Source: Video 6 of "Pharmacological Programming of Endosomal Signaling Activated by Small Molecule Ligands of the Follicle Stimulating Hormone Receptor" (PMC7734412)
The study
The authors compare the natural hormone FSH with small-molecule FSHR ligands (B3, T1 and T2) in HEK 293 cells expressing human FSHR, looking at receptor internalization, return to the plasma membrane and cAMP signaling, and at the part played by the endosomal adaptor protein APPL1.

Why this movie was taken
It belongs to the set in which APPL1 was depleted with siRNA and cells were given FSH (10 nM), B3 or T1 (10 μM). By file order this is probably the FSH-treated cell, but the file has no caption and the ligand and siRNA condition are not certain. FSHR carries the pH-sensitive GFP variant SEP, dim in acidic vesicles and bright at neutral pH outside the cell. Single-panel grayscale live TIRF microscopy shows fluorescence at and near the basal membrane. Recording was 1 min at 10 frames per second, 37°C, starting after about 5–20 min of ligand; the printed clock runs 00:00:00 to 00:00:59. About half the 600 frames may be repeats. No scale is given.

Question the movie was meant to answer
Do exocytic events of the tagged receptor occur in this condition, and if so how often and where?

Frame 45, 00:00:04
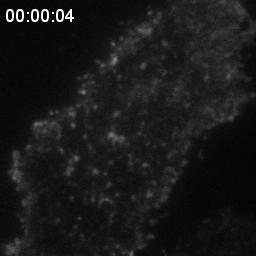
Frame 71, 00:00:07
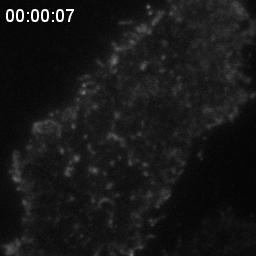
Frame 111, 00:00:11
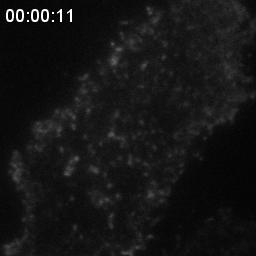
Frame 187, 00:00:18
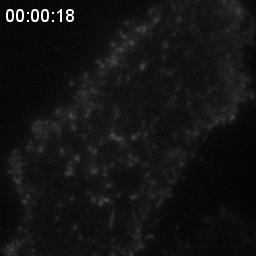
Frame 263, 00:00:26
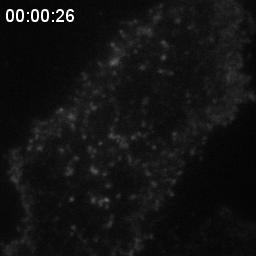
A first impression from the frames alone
One site opens, holds its receptor about two seconds, releases it, then flashes again 41 s later. From the frame-by-frame notes: an FSHR punctum switches on from a dark site soon after 3 s, stays compact, flares again at 5.0 s, then loses its core as surrounding signal rises, and is gone by about 5.8 s. The same site flashes for about 0.3 s near 46.1 s without clear spread. Established: SEP brightens when an acidic lumen meets neutral medium, and held or repeated SEP-receptor fusions are known in neurons. Inference: the carrier may open a narrow pore first and let receptor out later, and the site may be reused. For a gonadotropin receptor in HEK 293 cells, delayed release would separate restored access to ligand from lateral delivery. Two carriers fusing in turn, or an endosome shifting in the TIRF field, remain possible.

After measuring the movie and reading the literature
Receptor spot waits, then bursts into the membrane
In a HEK 293 cell, one carrier of the FSH receptor lights up as a tight spot for about two seconds and only then flares and spreads sideways; this rare pattern (7 clean cases among 1,242 brightening events in six movies) clearly exceeds chance in one other cell, and the second flash at the same site 41 seconds later may be coincidence.

What cannot be tested comes first: one pH-sensitive colour cannot tell a pore opening from a bright carrier arriving, so the mechanism below is inference.

A receptor returning to the surface should light up when its carrier opens and fade as receptors diffuse away. The site at x=79, y=217 does this in two steps. It turns on at frame 33, stays a fixed diffraction-sized spot for 1.8 s and dims meanwhile. At frame 51 it flares; the ring around it brightens as the core falls, and by about frame 59 it is gone. Locally corrected light is 748 early in the hold, 271 late and 881 at release, while the width grows from 1.5 to 2.5 px and more. Bleaching explains only about 4% of the dimming. Against a simple spread, a compact spot leaves from frame 53, so part of the late width is two bodies separating.

How common is it? A strict test found 8 hits among 1,242 brightenings in six movies; one proved to be moving spots, leaving 7: main 1 of 77, video2 4 of 98, video4 1 of 219, video7 1 of 401, video8 0 of 394, video1 0 of 53. Chance overlap of two events would give about 0.1 in video2 and 0.06-0.16 in the main movie, but 0.45-0.76 in video4 and 1.4-4.7 in video7. So only the FSH cell of video2 clearly exceeds chance. I make no claim for B3, T1 or APPL1 loss. The criteria were set after seeing examples.

The claimed reuse is weaker. The flash at frames 462-463 is real and within about 1 px of the first, with a dim tail to about frame 480, but three such pairs occur where one is expected (p=0.08).

I favour a single carrier that is confined first and opens fully later, because light at onset nearly equals light at release. A weakly acid docked carrier is a strong rival, and fits video7's dim hold and 6.6x burst; two carriers fusing at a hot spot is another.

The authors counted this site once: a box in Fig. 6C falls on it. They treat events as single puffs; figures 3 and 6, Supplemental Fig. 4 and both tables show no hold. The nearest work, PMC4217495, shows persistent and consecutive receptor release in neurons with pore reclosing, not seen in heterologous cells, but for events over 4 s, so these shorter holds do not contradict it. What is left as new is a short hold-then-burst of FSHR in HEK 293 cells, described but not explained.

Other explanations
(1) Docked, unopened, weakly acid carrier that steps quickly into the TIRF field, with one fusion at frame 51: about 30%. For: the tag alone cannot tell arrival from opening; video7 (55,97), with a dim hold and 6.6x burst, fits it best; the B3 kymograph in Fig. 3C has a faint line before its burst. Against: full brightness within 0.2 s and onset total about equal to release total. (2) Two carriers fusing in turn at one place: about 18%. For: total rises threefold at frame 51; random overlap explains videos 4 and 7; short-delay second steps exceed shuffled positions in video2 (8 vs 0.78), video8 (23 vs 8.8), video7 (46 vs 29.5), video1 (14 vs 0.39) but not clearly in video4 (5 vs 2.6, p=0.12) or the main movie (5 vs 2.2, p=0.053), where this detector missed the index release. A hot spot of separate carriers would give the same excess. Against: the first spot goes with the second burst; random overlap is too rare in video2. (3) Endosome splitting or moving without fusion: about 6%. For: the spot leaving at frame 53. Against: threefold rise in total and loss of most signal within about 0.7 s. (4) Compression or noise: about 1%. The site lies at an 8x8 block corner, so single-frame shape is unsafe, but summed light is not explained by it.

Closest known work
PMC4217495 (opened) is nearest: in hippocampal and striatal neurons SEP-tagged TfR, B2AR and GluR1 show persistent events (>4 s) and consecutive releases at one place, explained by pore closing, re-acidification and reopening, tested with bafilomycin and an mCherry second tag. Same: bright hold, dimming, later release at one place. Different: HEK 293 cells, a gonadotropin receptor, holds of about 1-2 s, no pH test. It says persistent events were not seen in heterologous systems, but its >4 s definition means our shorter holds do not contradict it. Left as new: only the descriptive short hold-then-burst for FSHR in HEK 293. PMC5732320 (opened): SEP-LHR puffs, mean duration 1.46 s; the passages read describe no two-step form. PMC4571095 (opened, search words not matched). PMC6705249 (Jullié 2014) could not be opened. PMC5525284 (abstract only): TIRF model with a release rate separate from diffusion.

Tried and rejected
Repeated frames: none. Bleaching as cause of dimming: about 4% against a 64% fall. Totals without local background exaggerated the jump at frame 51; local correction gives 3.2x. Site reuse after 41 s: not supported; same-site pairs exceed chance in video8 (56 vs 35), video1 (6 vs 1.2) and video4 (16 vs 8.1), not in video7 (35 vs 29.5) or video2 (1 vs 0.93), and may be blinking or mobile spots. My earlier claim that the pattern holds for FSH, T1 and B3 is withdrawn: videos 4 and 7 do not exceed chance overlap. Loose candidates fail on viewing: video8 (124,231) and video7 (111,160) are moving spots, and the two video1 candidates are flickering fixed spots without a cloud. The strict criteria were set after seeing examples, so counts are descriptive, and eligible brightenings include moving or flickering spots (77 in this cell against the authors' 5 boxes).

